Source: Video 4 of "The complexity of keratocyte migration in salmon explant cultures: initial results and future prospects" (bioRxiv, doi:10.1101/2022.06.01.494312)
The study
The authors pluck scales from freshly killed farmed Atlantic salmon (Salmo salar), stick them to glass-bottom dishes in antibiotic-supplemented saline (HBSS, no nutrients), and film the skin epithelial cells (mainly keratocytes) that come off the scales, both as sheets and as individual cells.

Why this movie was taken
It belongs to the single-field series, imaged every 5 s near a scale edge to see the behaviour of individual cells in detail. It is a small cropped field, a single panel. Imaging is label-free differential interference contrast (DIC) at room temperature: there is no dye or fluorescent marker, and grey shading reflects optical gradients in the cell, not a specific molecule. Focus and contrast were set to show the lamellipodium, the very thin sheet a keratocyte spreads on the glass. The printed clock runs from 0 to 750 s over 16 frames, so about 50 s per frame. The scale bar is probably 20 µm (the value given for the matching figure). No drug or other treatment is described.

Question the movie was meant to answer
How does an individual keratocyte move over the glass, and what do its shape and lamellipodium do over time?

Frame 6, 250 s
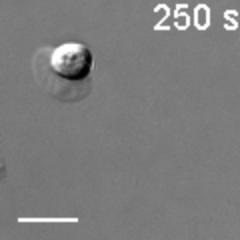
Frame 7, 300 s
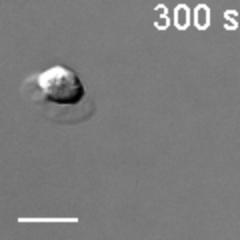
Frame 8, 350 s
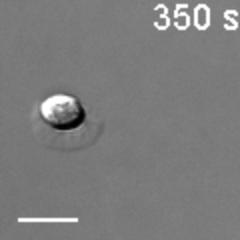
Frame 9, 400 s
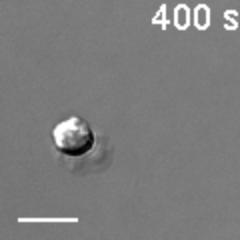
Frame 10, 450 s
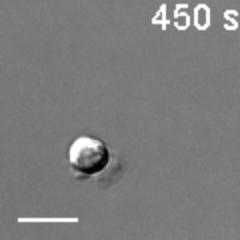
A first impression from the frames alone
The sense and approximate curvature of turning survive a near-complete loss of the front. Seen: the cell turns about 85° in one sense over roughly 34 µm of path (250-450 s). It then loses nearly all visible sheet, rounds up and crawls slowly (500-550 s), and briefly swings the other way toward a competing lobe at 600 s. After rebuilding it resumes the same sense, for a net turn of about 70° over roughly 35 µm (450-750 s). Turn per distance is therefore similar before and after (about 2-2.5° per µm), although turn per time is not. Established: keratocytes can follow circular paths, usually explained by an asymmetric but continuous front. Inference: if the front is erased, the bias may be stored elsewhere, for example in cell-body stress fibres, rear adhesions or nucleus position. Chance restart on one side is the simple alternative, and one cell cannot exclude it.

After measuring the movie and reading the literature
Crawling cell curves left twice around a collapse
A single fish skin cell curves left, almost balls up, veers right, then curves left again about twice as tightly; one restart in one cell cannot show that it remembers which way it was turning.

A memory of turning cannot be tested here: it needs many collapses, finer time steps and labelled cytoskeleton, and this movie gives one scorable event at 50 s steps without a label.

What is seen is one lone salmon keratocyte crawling on glass for 750 s. Its thin front sheet shrinks at about 100 s and again at 500-550 s, and it rounds up. Tracking is robust and drift small. From 200 to 450 s it turns left, 85 deg over 42 um, 2.5 deg/um. From 450 to 750 s the net turn is again left, 67 deg over 35 um.

The first reader was right that the front is nearly lost: after removing the optical halo, sheet area falls 80-90%, leaving a small ruffle and flap. An earlier, uncorrected figure of mine made the loss look milder.

The match in curvature is not real. It adds a 42 deg right swing (450-600 s) to a 109 deg left turn (550-750 s). With the front rebuilt (600-750 s) the cell curves at 5.6 deg/um [4.2-6.8], about twice as tightly as before. Around the first collapse the path is straight or slightly right, so no left bias is seen to pass through it.

Sense does return, in 1 of 1 event. In 11 of 13 steps (9-11 across settings) the cell next moves where its sheet lies, as an ordinary front-led cell would. The two consistent misses are at 100 and 600 s. At 600 s a larger south-west lobe and a smaller eastern lobe coexist, and the smaller one wins. The visible front therefore does not explain the decisive choice, and the remnant at 550 s points toward the earlier right swing rather than the winning lobe. Chance, general polarity or a hidden bias could all decide it; which one is untested. Chance or general polarity is my preferred reading (about 65%), since left or right is one binary outcome; random signs on the later turning steps give a net turn this large in a quarter of cases.

None of the four other movies opened offers a second case. One other cell in Fig. 2 bends the other way by eye, and the Video 5 cell rotates clockwise, weak evidence against a field-wide cue.

The source paper already shows this cell "balling up and turning" after apparent folding of its lamellipodium (Fig. 3) and plots its track (Fig. 2), without measuring it. Curved tracks of this size, round slow states and asymmetric fronts in turning keratocytes are known. What remains new is a single anecdote. The Fig. 2 and movie scale bars disagree about twofold, which affects deg/um but not the ratio.

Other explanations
1) Stored left-right bias in rear, stress fibres or nucleus (about 8%). For: left again, 1 of 1; near-complete loss of the sheet; the visible front mispredicts the 600 s choice. Against: right swing first, curvature about doubled. Cause untested.
2) Surviving front remnant seeds the new front (about 10%). For: ruffle and flap seen. Against: remnant direction does not match the winning lobe.
3) Substrate, flow or neighbour cue (about 10%). For: another cell's edge at lower left, frames 4-6; keratocytes can turn before touching (abstract of PMC6396918). Against: that edge is tens of um away and out of view by 300 s; one other single cell in Fig. 2 bends the other way by eye (1 cell); the Video 5 cell rotates clockwise. Neither tests a local patch of glass.
4) Drift or tracking artefact (below 2%): checks. The remaining few percent is unassigned.

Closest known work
Nearest opened: PMC5039689 (passages). Keratocyte tracks are curved, and rounder cells on soft gels curve more (0.17 at 1.5 kPa to 0.02 on the stiffest substrate; unit taken as per um). Same: DIC body tracking and curvature; this cell's 2.5 and 5.6 deg/um (0.043 and about 0.10 per um) lie in that range, scale permitting. Differs: no collapse and restart in the passages read.
PMC10449835 (opened): "mostly persistent migrations and occasionally short turns", a reversible slow mode with a deformed lamellipodium, left-right asymmetric sheet in turning cells. Differs: turning sense across a collapse not tested in the passages read.
PMC3086868 (opened): low-adhesion keratocytes are small, round and slow with variable protrusion. Differs: adhesion imposed; those cells stay left-right symmetric.
PMC6396918, PMC6050267: abstracts only.
Left as new: only the 1-of-1 return to a left turn after near-complete loss of the sheet, which is an anecdote.

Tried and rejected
My own first claim that the front lost only about threefold of its area: halo correction gives 80-90%. My idea that the SE/E flap seeded the winning lobe: remnant direction does not fit. Tracking setting sigma 2, threshold 40 broke up the cell. Sheet direction at 500 s depends on threshold: misses in 2 of 6 settings, and 550 s in 1 of 6. Frames 1-2 only by template match. Other movies: avalanche at 20 min frames too slow; tube movie tethered cells and one detached cell with a persistent front; rotating cell no collapse; cells on the sheet another type. Video 1 not opened (avalanche overview). Searches for polarity or handedness memory after front loss gave no direct match. Scale discrepancy unresolved.

